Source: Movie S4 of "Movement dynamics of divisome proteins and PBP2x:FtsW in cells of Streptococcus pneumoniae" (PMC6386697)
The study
The authors use TIRF microscopy, including at single-molecule level, to follow cell division and peptidoglycan synthesis proteins in live cells of the ovoid bacterium Streptococcus pneumoniae (unencapsulated D39 derivative).

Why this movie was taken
It follows individual molecules of FtsZ, the tubulin homologue that forms filaments in the division rings. Strain IU14352 makes FtsZ-HaloTag and EzrA-mNeonGreen. Red: FtsZ-HaloTag labelled with a limiting amount of JF549 ligand, so that only a few molecules are visible. Green: EzrA-mNeonGreen, a marker for where the rings are. Blue: cell outlines from bright field. TIRF illuminates only about 100-150 nm nearest the coverslip, so molecules outside this slice are not seen. Single panel, untreated cells; one frame per second for 180 s (clock printed in the frames). Scale bar 1 µm.

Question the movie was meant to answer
How do single FtsZ molecules behave over time, do they change position or not, and how long does each stay visible?

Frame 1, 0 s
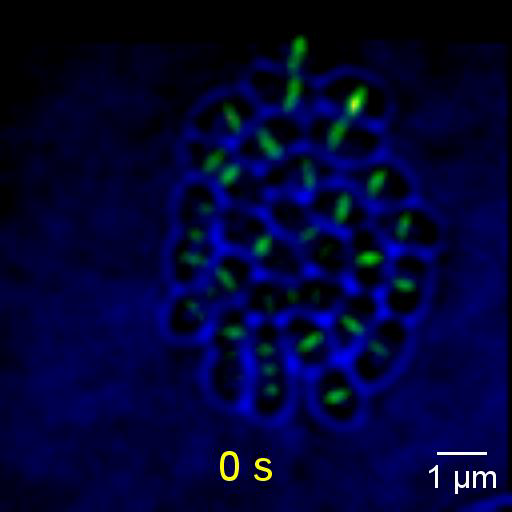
These are ovoid pneumococci in a tightly packed microcolony, each dividing across planes perpendicular to its long axis. FtsZ polymerises with GTP into short filaments tethered beneath the membrane by partners such as FtsA and EzrA, and the resulting ring organises septal and peripheral wall synthesis. In other bacteria these filaments treadmill: subunits join one end and leave the other, so the filament advances while each subunit should stay in place until it is released. Sparse HaloTag labelling tests this directly: a stationary spot that vanishes fits a subunit held in a filament, whereas a travelling one would mean the subunit itself moves. Visible duration approximates residence time, though bleaching can shorten it.

EzrA marks assembled rings in most cells, seen as short bars across the cell because TIRF captures only the arc against the coverslip. Many cells carry one midcell bar; some elongated cells have two or three bands in series, probably a maturing septum with newer rings at the daughter equators. Fainter bands may be young, constricted or poorly illuminated rings. One strong FtsZ signal lies within the EzrA band of a cell at the colony's upper right edge, with a possible weaker one in a ring at the upper left. So at least one labelled FtsZ is ring-associated, but a single frame cannot show whether it moves.

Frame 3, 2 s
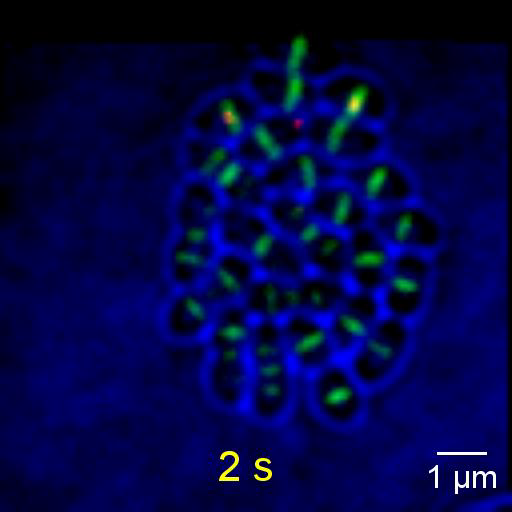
FtsZ subunits are joining or being held in existing division rings rather than travelling quickly around them. In the upper-left cell, the doubtful FtsZ signal becomes distinct within the EzrA band at 1 s and is still there at 2 s, as expected if a labelled subunit was captured by a filament, though dye blinking or entry into the thin illuminated layer could look the same. The FtsZ in the upper-right ring stays put throughout. This fits treadmilling with stationary subunits, but only weakly: at the roughly 30 nm/s reported for treadmilling, a moving subunit would cover only about 60 nm in 2 s.

At 2 s another FtsZ signal appears near the end of a cell, some 0.7 µm from that cell's EzrA ring. It may be a molecule or short filament briefly on the membrane outside the ring, but one frame cannot separate this from noise. The EzrA rings hold their positions, so they serve as a stable reference.

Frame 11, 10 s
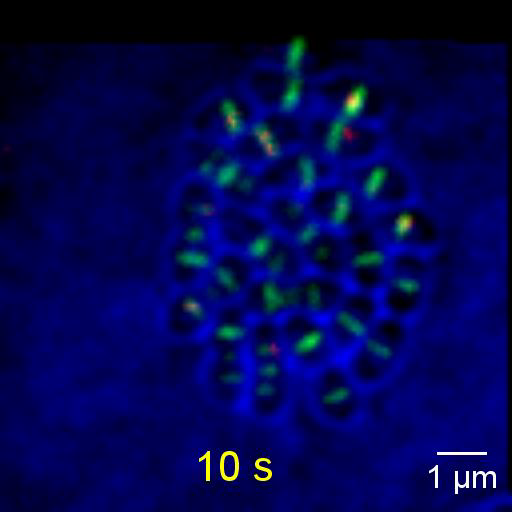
FtsZ subunits stay fixed within rings, while the apparent spread of FtsZ to more rings is probably partly a display effect. The FtsZ signals in the upper-left and upper-right rings keep nearly the same place along EzrA for 8 s, although the upper-left one drops out at 4 s and is back at 5 s, as a blinking dye or a quickly replaced subunit would. At about 30 nm/s, a subunit carried along would have moved roughly 240 nm, so this is stronger evidence for immobility than before, although replacement by a neighbouring labelled molecule could mimic persistence.

FtsZ becomes visible in many other rings from 6 s, among them the lower-left corner ring and the ring beside the upper-left one. These signals brighten together and over several seconds, out of a background clipped to black, so dim molecules already bound may simply be crossing the visible threshold; capture of one dye should brighten in a single step. The right-edge FtsZ, which jumps up at 10 s, is a better candidate for capture. Two patches along one ring from 8 s more likely mean several molecules than one travelling. A central ring's FtsZ, seen from 3 s, flickers and is lost by 9 s, through release or bleaching.

The off-ring signal at 2 s shows again at the same cell end at 4 s, so it was probably not single-frame noise; another appears beside a ring at 10 s.

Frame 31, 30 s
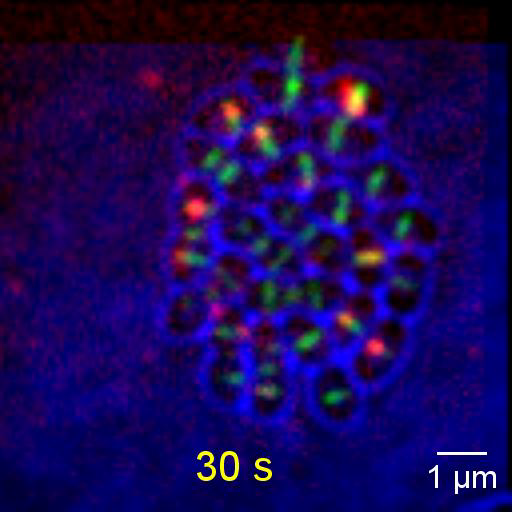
FtsZ subunits hold their sites within rings without visibly travelling around them. One FtsZ signal stays near the outer end of the ring beside the upper-left cell from 13 to 30 s; at 30 nm/s a carried subunit would have crossed roughly 0.5 µm, most of the visible arc. The second patch there at 10 s is gone by 13 s, supporting separate molecules. FtsZ also keeps one place in a lower-left elongated cell's upper ring from about 15 s and in a right-central ring from 16 to 29 s. Residence times vary: the lower-left corner ring loses its FtsZ abruptly at 15 s and the right-edge ring by 23 s, while a central cell shows FtsZ only around 13–17 s. Release, bleaching or blinking could end each signal.

Until about 15 s many rings still brighten together as the dark background lifts, so the display probably exaggerates the number of new captures. Later appearances come in a single step, as in the left-edge ring at 21 s and a lower-right ring at 23 s, and fit capture better. The upper-left ring's FtsZ is absent from 11 to 14 s and again around 22–25 s, so it is probably not one persistent subunit. Spots outside the colony show that off-ring signals may be stray dye.

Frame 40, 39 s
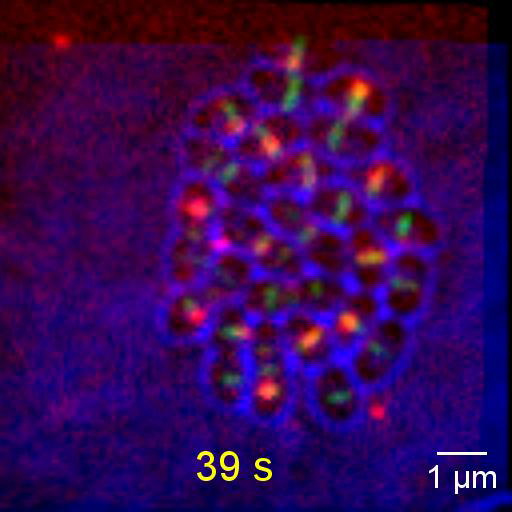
FtsZ subunits keep exchanging across the colony, with several captures now clustered in time. The left-edge FtsZ holds its place for all 9 s, in which a carried subunit at 30 nm/s would have moved about 270 nm. FtsZ appears by 34 s in a lower-central ring, by 36 s in the bottom, right-upper and topmost rings, and at 38 s in the lower-left corner ring, and stays in each through 39 s. The lower-right FtsZ, present at 36 s, is gone by 38 s, after release or bleaching.

In the ring beside the upper-left cell, FtsZ stays at the outer end until about 35 s, is absent at 36 s, returns there at 38 s, then lies about 0.3 µm inward at 39 s. That step is far too fast for treadmilling, so a different subunit probably bound, though release and rebinding of the same one is possible. In the upper-right ring, FtsZ signal alternates between parts of the arc, so its persistence since 0 s probably reflects several molecules, not one long-lived subunit.

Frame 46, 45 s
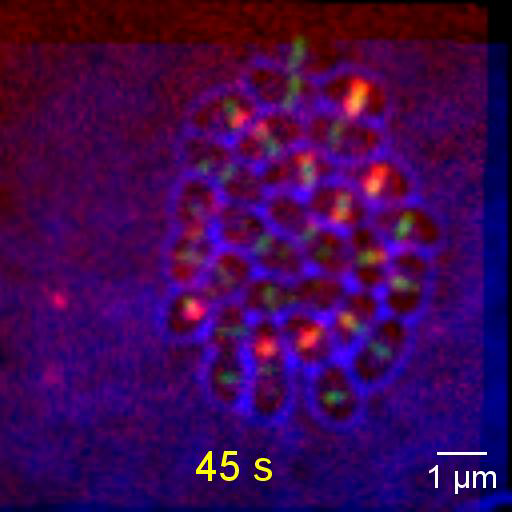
FtsZ subunits continue to turn over within rings, and most hold position, with one possible exception. The lower-central FtsZ, first seen by 34 s, stays in place through 45 s; over those 11 s, a subunit carried at 30 nm/s would have moved about 330 nm. In the lower-left corner cell, however, the FtsZ that appeared at 38 s shifts steadily along its arc, by about 0.15 µm up to 45 s. A subunit sliding with its filament would do this, but so would two bound molecules whose brightness changes in turn.

Elsewhere, residence ends abruptly: the topmost ring loses its FtsZ by 40 s and the bottom cell's lower ring by 43 s, through release or bleaching. FtsZ held at one end of the lower-left elongated cell's upper ring since about 15 s also goes at 45 s. At 44 s, FtsZ appears about 0.9 µm from the lost bottom signal, in another EzrA band of the same three-banded cell. Treadmilling could not cover that gap in 2 s; a new capture is likely, although a released subunit could diffuse there and rebind.

A right-central ring gains FtsZ at one end by 41 s and keeps it. In the upper-right ring, FtsZ spreads along the arc from 43 s, probably because more than one labelled subunit is bound. The ring beside the upper-left cell shows strong FtsZ only at 41–42 s, then fainter signal nearer its outer end, again suggesting exchange.

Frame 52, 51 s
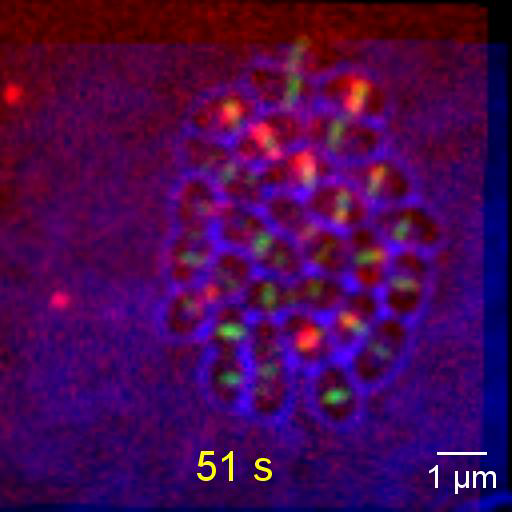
FtsZ subunits keep exchanging in EzrA-marked rings, and both long and brief stays now show. In the lower-left corner cell, FtsZ remains until 50 s and is gone at 51 s: a stay of about 13 s since 38 s that ends in one step, as release or bleaching of a single molecule would. During that stay it shifted about 0.2 µm along the arc, an average of roughly 16 nm/s, about half the usual treadmilling speed, so either this subunit slid or two neighbouring molecules were unresolved. Of two lower-central FtsZ signals, the left one is lost by 47 s while its neighbour stays. FtsZ then shows at 47–48 s at the end of an adjacent cell's ring, the site that had been empty since 45 s, through rebinding, another molecule or a recovering dye. Single-frame signals at a right-edge ring (47 s) and an upper ring (48 s) are probably brief captures or noise.

The upper-left ring loses FtsZ by 47 s, then regains it about 0.2 µm along the arc at 51 s, more likely by new binding than travel. One caution: an apparently stuck dye spot outside the colony also dims and recovers, so short gaps need not mean release.

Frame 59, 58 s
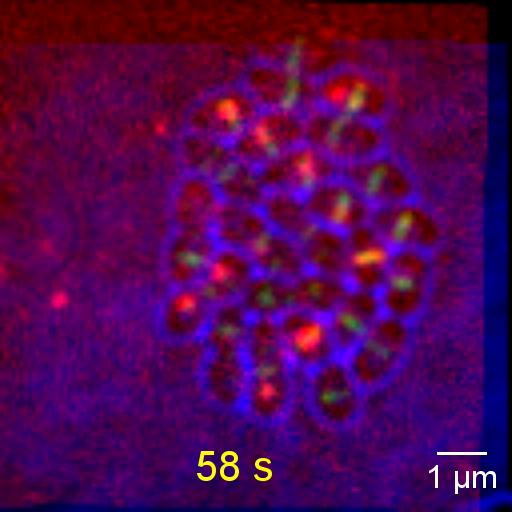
FtsZ subunits keep being captured and lost in rings that stay put, and some now dwell briefly beside a ring. The lower-central FtsZ holds its place for all 7 s, when a carried subunit at 30 nm/s would have moved about 210 nm, while the ring to its right, occupied with fluctuating brightness since about 18 s, loses its FtsZ after 56 s. A left-central cell gains FtsZ at 55 s and keeps it; at the right side of the colony, a ring brightens first at one end (54 s), then along its length, more likely through further captures than travel.

In the ring beside the upper-left cell, FtsZ sits at both ends at 51–53 s, about 0.5 µm apart. The outer one is gone by 54 s, the inner one stays to 56 s, and the outer end is occupied again by 58 s. At least two molecules are involved, so this apparent inward and outward shift is alternate occupancy of sites, not directed movement.

In the upper-right cell, FtsZ lies about 0.35 µm off the EzrA band from 56 to 58 s, possibly a membrane-bound filament outside the ring, though dye spots outside the colony can also linger for seconds.

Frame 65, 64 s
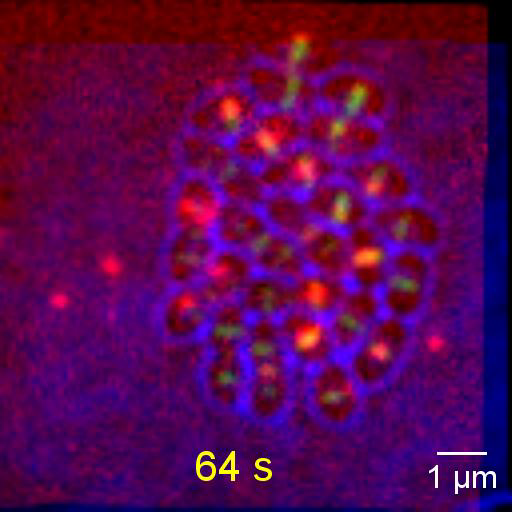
FtsZ subunits keep being captured in stationary rings, with several new stays beginning. The lower-central FtsZ holds its place throughout; a subunit carried at 30 nm/s would have moved about 180 nm. FtsZ appears in the lower-right ring at 59 s, in the left-edge ring at 60 s and at the outer end of the topmost ring at 61 s, and all remain at 64 s. The bottom cell's FtsZ is lost by 59 s through release or bleaching.

Above the lower-central ring, FtsZ appears off-band at 62 s, then about 0.7 µm away within EzrA from 63 s. Two different molecules are likely; diffusion followed by capture is possible, but treadmilling is far too slow.

In the upper-right cell, off-band FtsZ disappears at 59–60 s and returns at 61–62 s near the same place. At 63 s it lies about 0.2 µm nearer the EzrA band, and it is gone at 64 s. Blinking or repeated binding explains the gap; the last step could be a loosely held molecule drifting or a second one. The right-hand ring's FtsZ also dips at 60 s, but EzrA dims too, so focus may contribute.

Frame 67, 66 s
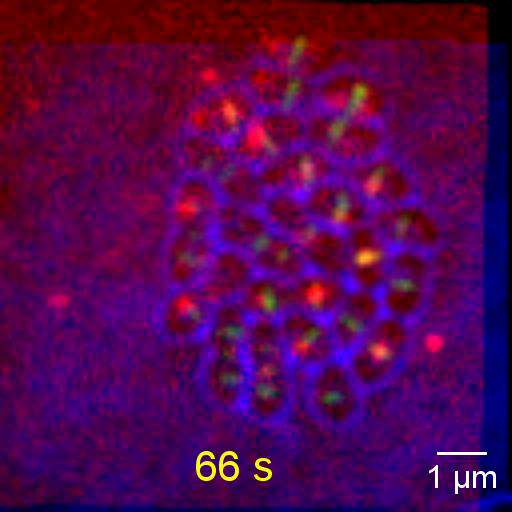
FtsZ subunits go on leaving and joining fixed rings, and one of the longest stays so far now ends abruptly. The lower-central FtsZ, tracked in place since 34 s, is gone at 65 s. A single bound molecule would end this way through release or bleaching, although unseen replacement could have lengthened the apparent 30 s stay. FtsZ reappears in that ring at 66 s about 0.2 µm along the EzrA band, probably a new capture. The topmost ring's FtsZ also disappears at 65 s, after about 4 s. The left-edge ring loses one of two FtsZ signals while the other stays, supporting independent subunits.

In the ring beside the upper-left cell, FtsZ shifts about 0.2 µm to one side of EzrA within 1 s. That is too fast for treadmilling, so rebinding, another molecule or brief diffusion is likelier. The lower-right and right-central FtsZ hold position, the latter since 41 s. Brief off-ring signals in upper cells at 66 s remain ambiguous, since dye outside the colony also appears for a single frame.

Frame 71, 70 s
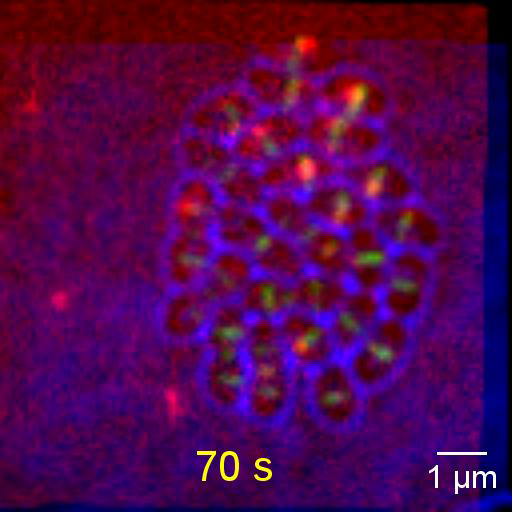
FtsZ subunits leave several fixed rings within a few seconds, while others stay bound. A ring at the right of the colony loses its FtsZ at 67 s and the lower-left corner ring at 68 s. At 70 s, FtsZ is abruptly lost from the upper-left ring, the lower-right ring (occupied since about 59 s) and the ring just above the lower-central one (since about 63 s). EzrA stays visible there and neighbouring FtsZ signals persist, so focus loss is unlikely; independent release or bleaching fits better. The upper-central, right-central and lower-central FtsZ hold position for all 4 s, though a carried subunit at 30 nm/s would have moved only about 120 nm.

New captures continue: the topmost ring gains FtsZ at its outer end at 69 s and keeps it. In the upper-right ring, FtsZ lies mid-arc at 68–69 s, then about 0.4 µm away at the outer end at 70 s, probably a different subunit binding.

At 67 s only, FtsZ signals appear at three sites off or beside EzrA bands, perhaps molecules briefly touching the membrane without being captured, though stray dye remains possible.

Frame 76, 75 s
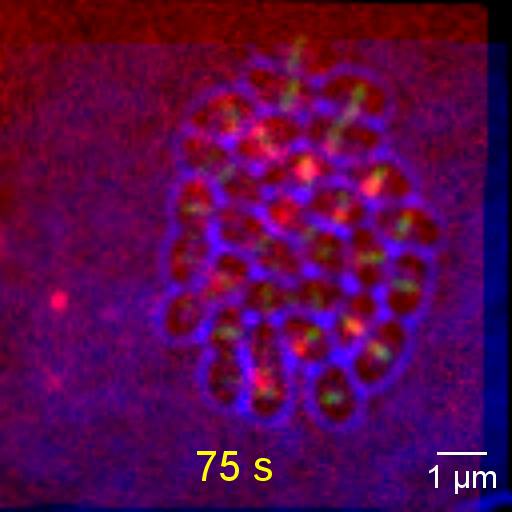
FtsZ subunits keep turning over within stationary rings, and long-held and briefly bound molecules now sit side by side. The upper-central, right-central and lower-central FtsZ keep their places throughout the 5 s, in which a carried subunit at 30 nm/s would have moved about 150 nm. The topmost ring loses its FtsZ abruptly at 72 s after roughly 3 s, and the upper-right ring's FtsZ fades and is gone by 74 s.

In the left-edge ring, FtsZ appears about 0.4 µm along EzrA at 73 s while the first signal remains, so a second subunit probably bound. Both signals drop sharply at 74 s with EzrA still visible. Near-coincident release or bleaching could do this, as could loss of a shared filament.

A lower-right cell's ring captures FtsZ at 73 s and holds it through 75 s. Signals seen only at 73 s, at the lower-left corner cell's edge and beside a central EzrA band, may be brief membrane contacts or stray dye. FtsZ newly visible in the bottom-left cell at 75 s cannot yet be judged.

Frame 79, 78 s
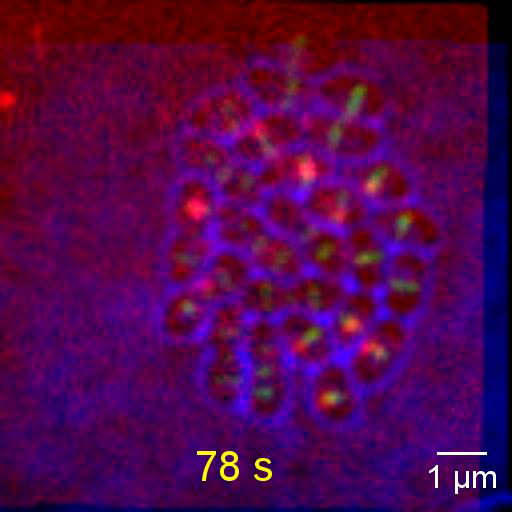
FtsZ subunits are being captured at new sites while long-bound ones stay fixed. The left-edge ring, which lost most of its FtsZ at 74 s, regains a strong signal on its EzrA band in a single step at 77 s and keeps it at 78 s. New binding is likely, although a blinking dye could also recover this way. The bottom cell's ring gains FtsZ toward one end at 78 s, too recently to judge its stay.

The upper-central FtsZ has now held its place since about 52 s. In those 26 s a carried subunit at 30 nm/s would have moved about 0.8 µm, so this is one of the clearer cases for immobility. The right-central FtsZ, in place since 41 s, also stays put, though dimmer at 77 s.

Other contacts are short: FtsZ in a bottom cell and in a central cell, both seen at 75 s, is gone by 76 s, and the upper-right ring shows it near one end only around 76 s. These may be brief captures, with release, bleaching or noise as possible explanations for their brevity.

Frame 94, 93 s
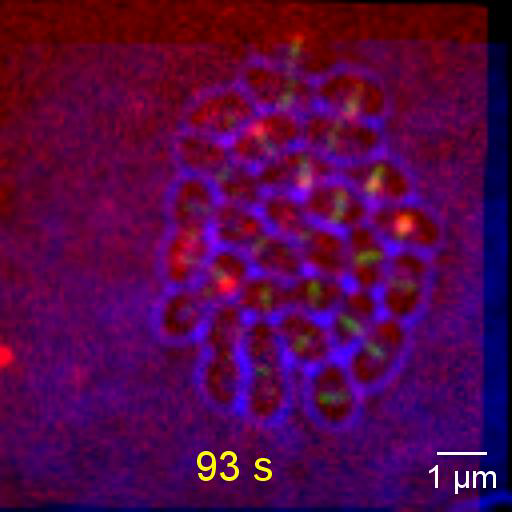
FtsZ subunits complete several long stays in this interval, leaving rings whose EzrA remains in place. The right-central FtsZ, in place since 41 s, goes at 90 s. It stayed within about 0.1 µm for 48 s, in which a subunit carried at 30 nm/s would have moved about 1.4 µm; its even brightness and one-step end fit a single molecule, though unseen replacement is possible. The upper-central FtsZ, held since about 52 s, is last clear at 83 s, and a weaker signal about 0.25 µm along EzrA from 88 to 93 s is more likely a new capture than travel. The lower-central FtsZ that arrived at 66 s and a lower-right one from 73 s both go between 90 and 93 s. The bottom ring's FtsZ lasts from 78 to 92 s, and the left-edge signal ends after 87 s. Release or bleaching could end each stay.

FtsZ appears by 83 s in a left-central cell and by 85 s in a right-edge ring, and both stay put to 93 s. Upper-left FtsZ shifts about 0.3 µm between 83 and 84 s and is lost by 90 s, so rebinding or replacement is likelier there than treadmilling.

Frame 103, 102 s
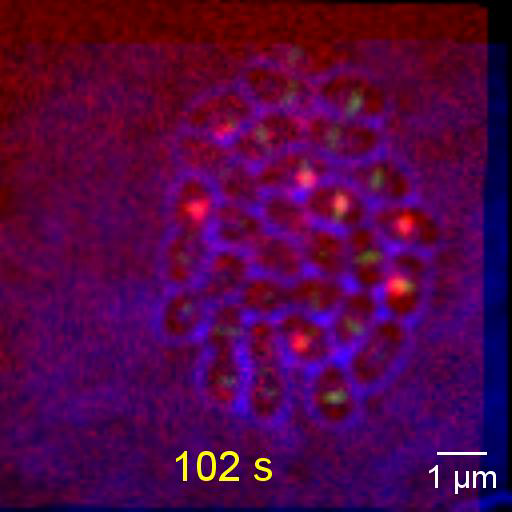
FtsZ subunits are being captured in a fresh set of stationary rings while a few older stays continue. The right-edge FtsZ, present since about 85 s, still holds its site at 102 s; carried at 30 nm/s, a subunit would have moved about 0.5 µm, so this is another strong case for immobility. The left-central FtsZ, seen by 83 s, is gone at 94 s in one step, through release or bleaching. The upper-central FtsZ keeps its place but dips at 100 s, so blinking or replacement could be hidden in its apparent stay.

FtsZ appears within the right-central ring at 97 s, about 0.3 µm from the site vacated at 90 s, and in the left-edge and lower-central rings at 100 s; all persist to 102 s. The ring below the right-edge one gains FtsZ only at 102 s.

Two spots near the lower-right cell at 94 s, one of which lasts to 95 s, and one in a cell at 100 s are perhaps brief membrane contacts, though stray dye outside the colony is equally transient. FtsZ in a bottom cell lasts from 97 to 101 s. It lies where that cell's lowest EzrA band stood earlier, so it is probably bound in a ring whose EzrA has faded.

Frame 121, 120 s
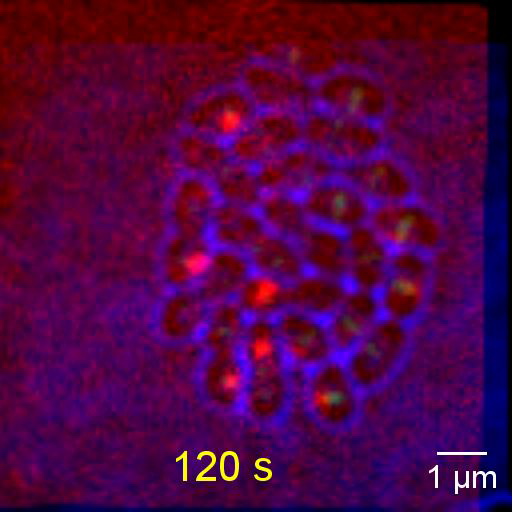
FtsZ subunits finish two long stays and begin several new ones, with no sign of directed travel. The right-edge FtsZ, followed since 85 s, is still near its site at 118 s and gone by 120 s; carried at 30 nm/s, it would have moved about 1 µm, roughly the whole visible arc. The right-central FtsZ, seen from 97 s, also holds its site through 118 s before being lost. EzrA remains in both rings, so release or bleaching is more likely than focus loss.

A bottom-left cell holds a newly captured FtsZ from 103 s. The left-edge cell is a late divider with shallow constriction and a ring in each half: its lower-half ring gains FtsZ at 106 s and keeps it to 120 s, while the upper-half FtsZ fades at 106–107 s. The two signals overlap at 106 s, so separate molecules are likelier than one relocating. The upper-left ring gains FtsZ at 114 s and also keeps it.

In an elongated lower-central cell, weak, fluctuating FtsZ lies at one site from 103 s, and a bright signal about 0.3 µm away at 120 s probably marks a new capture. EzrA is dimmer overall, probably from bleaching, making fainter rings harder to assign.

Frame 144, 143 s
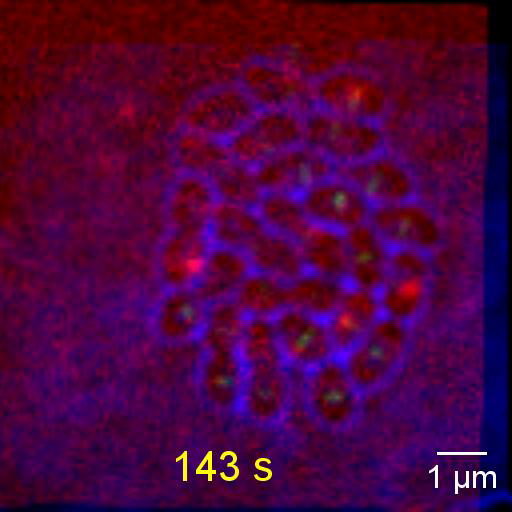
FtsZ subunits keep being released from and captured in stationary rings, and one of the longest stays shows no directed travel. The FtsZ in the lower half of the left-edge cell, present since 106 s, is still in place at 143 s and about as bright. It stays within about 0.15 µm over the last 23 s, when a subunit carried at 30 nm/s would have moved about 0.7 µm. A second signal about 0.2 µm beside it around 126–130 s shows that company, and so replacement, can be hidden. In a lower-right ring, FtsZ sits at one site from about 126 to 132 s, about 0.3 µm away from 133 to 141 s, and at the first site again at 143 s. Both sites are lit at 141 s, so separate molecules are likelier than one wandering.

The bottom-left FtsZ, held since 103 s, is gone by 124 s, and the upper-left one by 126 s, through release or bleaching. FtsZ in the cell below the upper-left one lasts from about 125 to 137 s. The lower-central cell loses FtsZ at 125 s and shows it again at 136–141 s about 0.25 µm from the site lit at 120–124 s, probably a new capture. A strong upper-right spot at 132 s lies off the EzrA band; an equally bright spot outside the colony then makes stray dye plausible.

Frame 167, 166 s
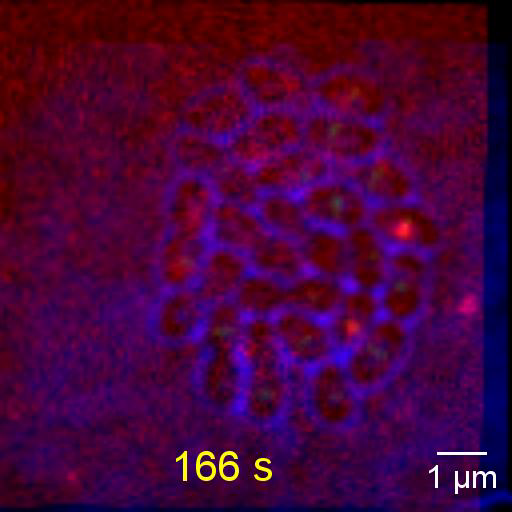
FtsZ subunits complete several stays in fixed rings while new captures follow. The FtsZ in the lower half of the left-edge cell, followed since 106 s, stays within about 0.1 µm until 154 s. Over those 48 s, a subunit carried at 30 nm/s would have moved about 1.4 µm, so this strongly favours immobility, although hidden replacement could lengthen the stay. An upper-left FtsZ captured at 146 s and one in the ring below the right-edge ring, at 150 s, are also last seen at 154 s. Another lower-right FtsZ, captured at 154 s, persists, so focus loss is unlikely and near-coincident release or bleaching fits better.

A right-edge ring gains FtsZ by 158 s and keeps it in place through 166 s. In the right-central ring, FtsZ occupies one end of EzrA only around 145–153 s. In the upper-right ring, FtsZ fades after 148 s and is next seen at 151 s about 0.35 µm along the arc; the gap makes new binding likelier than movement. Strong signals at 162 s, in left-edge and upper cells, are gone by 166 s, but similar stray dye appears outside the colony.

